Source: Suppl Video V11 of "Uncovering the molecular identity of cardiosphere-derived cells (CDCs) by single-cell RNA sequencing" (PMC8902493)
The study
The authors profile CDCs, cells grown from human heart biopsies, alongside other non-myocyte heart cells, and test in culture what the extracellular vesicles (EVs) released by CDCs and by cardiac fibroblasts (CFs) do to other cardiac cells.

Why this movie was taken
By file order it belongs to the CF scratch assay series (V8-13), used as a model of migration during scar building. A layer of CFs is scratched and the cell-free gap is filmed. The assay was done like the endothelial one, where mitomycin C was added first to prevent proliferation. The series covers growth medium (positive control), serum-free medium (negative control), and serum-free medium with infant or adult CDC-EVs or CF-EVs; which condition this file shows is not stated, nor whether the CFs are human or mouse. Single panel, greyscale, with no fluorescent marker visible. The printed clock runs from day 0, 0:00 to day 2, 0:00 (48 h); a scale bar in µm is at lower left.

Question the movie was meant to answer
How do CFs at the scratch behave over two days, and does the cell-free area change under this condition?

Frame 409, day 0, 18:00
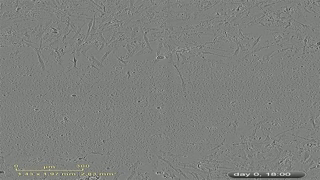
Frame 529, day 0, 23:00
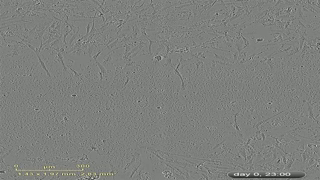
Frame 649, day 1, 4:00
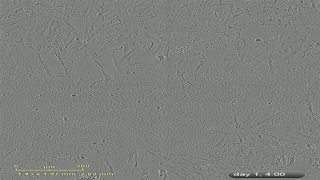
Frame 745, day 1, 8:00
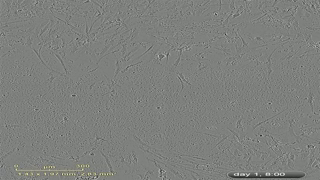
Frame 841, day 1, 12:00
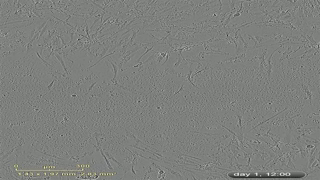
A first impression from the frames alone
Fine substrate grain disappears in patches that stay smooth with no obvious cell on them. Seen: the gap carries a fine grain. From about 19:00 to 21:00 a smooth patch opens beside the cell that rounded and respread, and it remains smooth and widens over the next hours while visible spindles occupy only its borders. The smoothness therefore is not limited to recognisable cell bodies. Established: crawling cells can clear or ingest particles from their path (phagokinetic tracks), fibroblasts deposit matrix, and very thin lamellae can be almost invisible without phase halos. Inference: the patches may be cleared or remodelled substrate, or broad flat lamellae. The two readings matter because a texture-based closure measure would report ground visited in one case and ground occupied in the other. If the grain is deposited medium material, the cells may be collecting it.

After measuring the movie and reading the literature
Dish speckle vanishes where heart fibroblasts advance
The bare strip in this scratch movie carries a fixed speckle that is lost wherever heart fibroblasts advance and was not seen to come back within two days, but the movie cannot show whether the cells cleared it or still cover it as thin sheets.

The deciding test cannot be run here: no label tells empty ground from ground under a thin cell. The optical observation holds; its cause remains open.

Human cardiac fibroblasts crawl into a scratch, in the infant CF-EV well by the authors' numbering. Between two spindles at the upper left front, local contrast falls from about 7 to about 2 between hours 18 and 21 and stays low for some twenty hours, while the smooth area grows from 50 to over 500 pixels. Its edges follow cells, not codec blocks, and chance smooth areas in the gap are 5-13 pixels to hour 35. The codec flattens weak contrast, so 'smooth' does not mean featureless.

The grain is a fixed pattern that shifts with attached debris. A drift-tolerant predictor from hours 6-14 reproduces withheld gap at r about 0.9 through the first day and 0.69 at the end. It fails where cells arrive: 9,528 pixels lost the pattern and 20 regained it, against 89% in a simulated cover-and-release.

Did cells leave that ground? I looked for sites with a visible cell, then gap-like unoriented contrast for four hours. Of eight, none regained the original pattern, seven stayed near zero and one was partial; three smooth sites also stayed without it. That leans towards altered ground. Against it, only 2,968 lost pixels ever showed a clear cell, two of the eight sites held a stable texture, and the intact cell layer shows stable texture just as often. The best candidate's texture also differs from gap grain. So I withdraw new texture as proof of rearrangement and put altered ground at 45%, level with continuous thin cover.

For the smooth patch, lamella is likelier (60%): it sits concavely between spindle edges, joins the sheet behind, and regains texture as cells move in. Lasting clearance gets 30%.

Loss and smooth ground repeat clearly in one of five other movies, V13; V12 is too weakly grained, its many counted returns are unusable, and three, including both controls, have too little grain. One well per condition cannot tie grain to EVs.

The paper reports only hand-outlined cell-free area and does not mention the grain. For automated texture measures the caution is that most lost ground has gap-like contrast; 390 of 8,947 pixels were smooth at the end. Deliberate bead clearing is long known; what remains new is an incidental, unproven resemblance.

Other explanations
1. Continuous cover by thin or stationary cells, substrate unchanged. For: patch geometry, cells near nearly all lost ground, stable texture inside the cell layer too. Against: none of 8 sites regained grain. 45%, level with altered ground.
2. Compression. The codec flattens low contrast, so residual SD in a patch is not quantitative. Against it as cause: edges not block-aligned, about 20 independent images, area far above chance. 4%.
3. Illumination, focus or drift. Drift is real: raw match in never-visited gap falls to 0-0.6 at many hours, and the corrected match still declines to 0.69. Normalising to the gap at each hour removes this. 4%. 
4. Camera pattern: rejected; it shifts with debris.
5. Origin of grain (EV or protein aggregates, residue of scraped cells, plate surface, focus or display contrast): not separable. Visible grain in 3 of 4 EV wells opened and 0 of 2 controls, one well per condition; the infant CDC-EV well has as little as the negative control (1.2 vs 1.15).

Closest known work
Nearest: PMC1079802 (opened), cells clear and ingest fluorescent beads leaving bead-free tracks; it cites Albrecht-Buehler 1977, phagokinetic tracks of 3T3 cells. Same: a particulate texture lost where cells go. Differs: beads added and identified, clearance verified. What is left as new is only that an unidentified background grain in an ordinary scratch movie behaves in a way compatible with this; clearance is not shown.
PMC2195451 (opened): transmitted-light bead-track assay, beads near 400 nm optimal. Same readout, deliberate beads.
PMC5691206 (opened): spreading aggregates clear microparticles by uptake.
PMC10431708 (opened): fibroblasts deposit membranous tracks; a possible overlay, not removal.
PMC8257581 (opened): cells leave long-lived footprints; no grain.
PMC3212570 (title/abstract only): texture-patch segmentation of bright-field images of multicellular regions.

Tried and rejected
Raw correlation with early grain failed through sub-pixel drift; replaced by a shift-tolerant predictor with held-out columns. Grain returning when cells leave: not seen, 20/9,528 px and 0/8 sites. New stable texture as proof of rearranged ground: withdrawn, the intact cell layer scores as high. Block artefact and camera noise: rejected. EV-only origin: weakened by the grain-poor infant CDC-EV well. All lost ground being smooth: rejected. V12 return count: unusable.

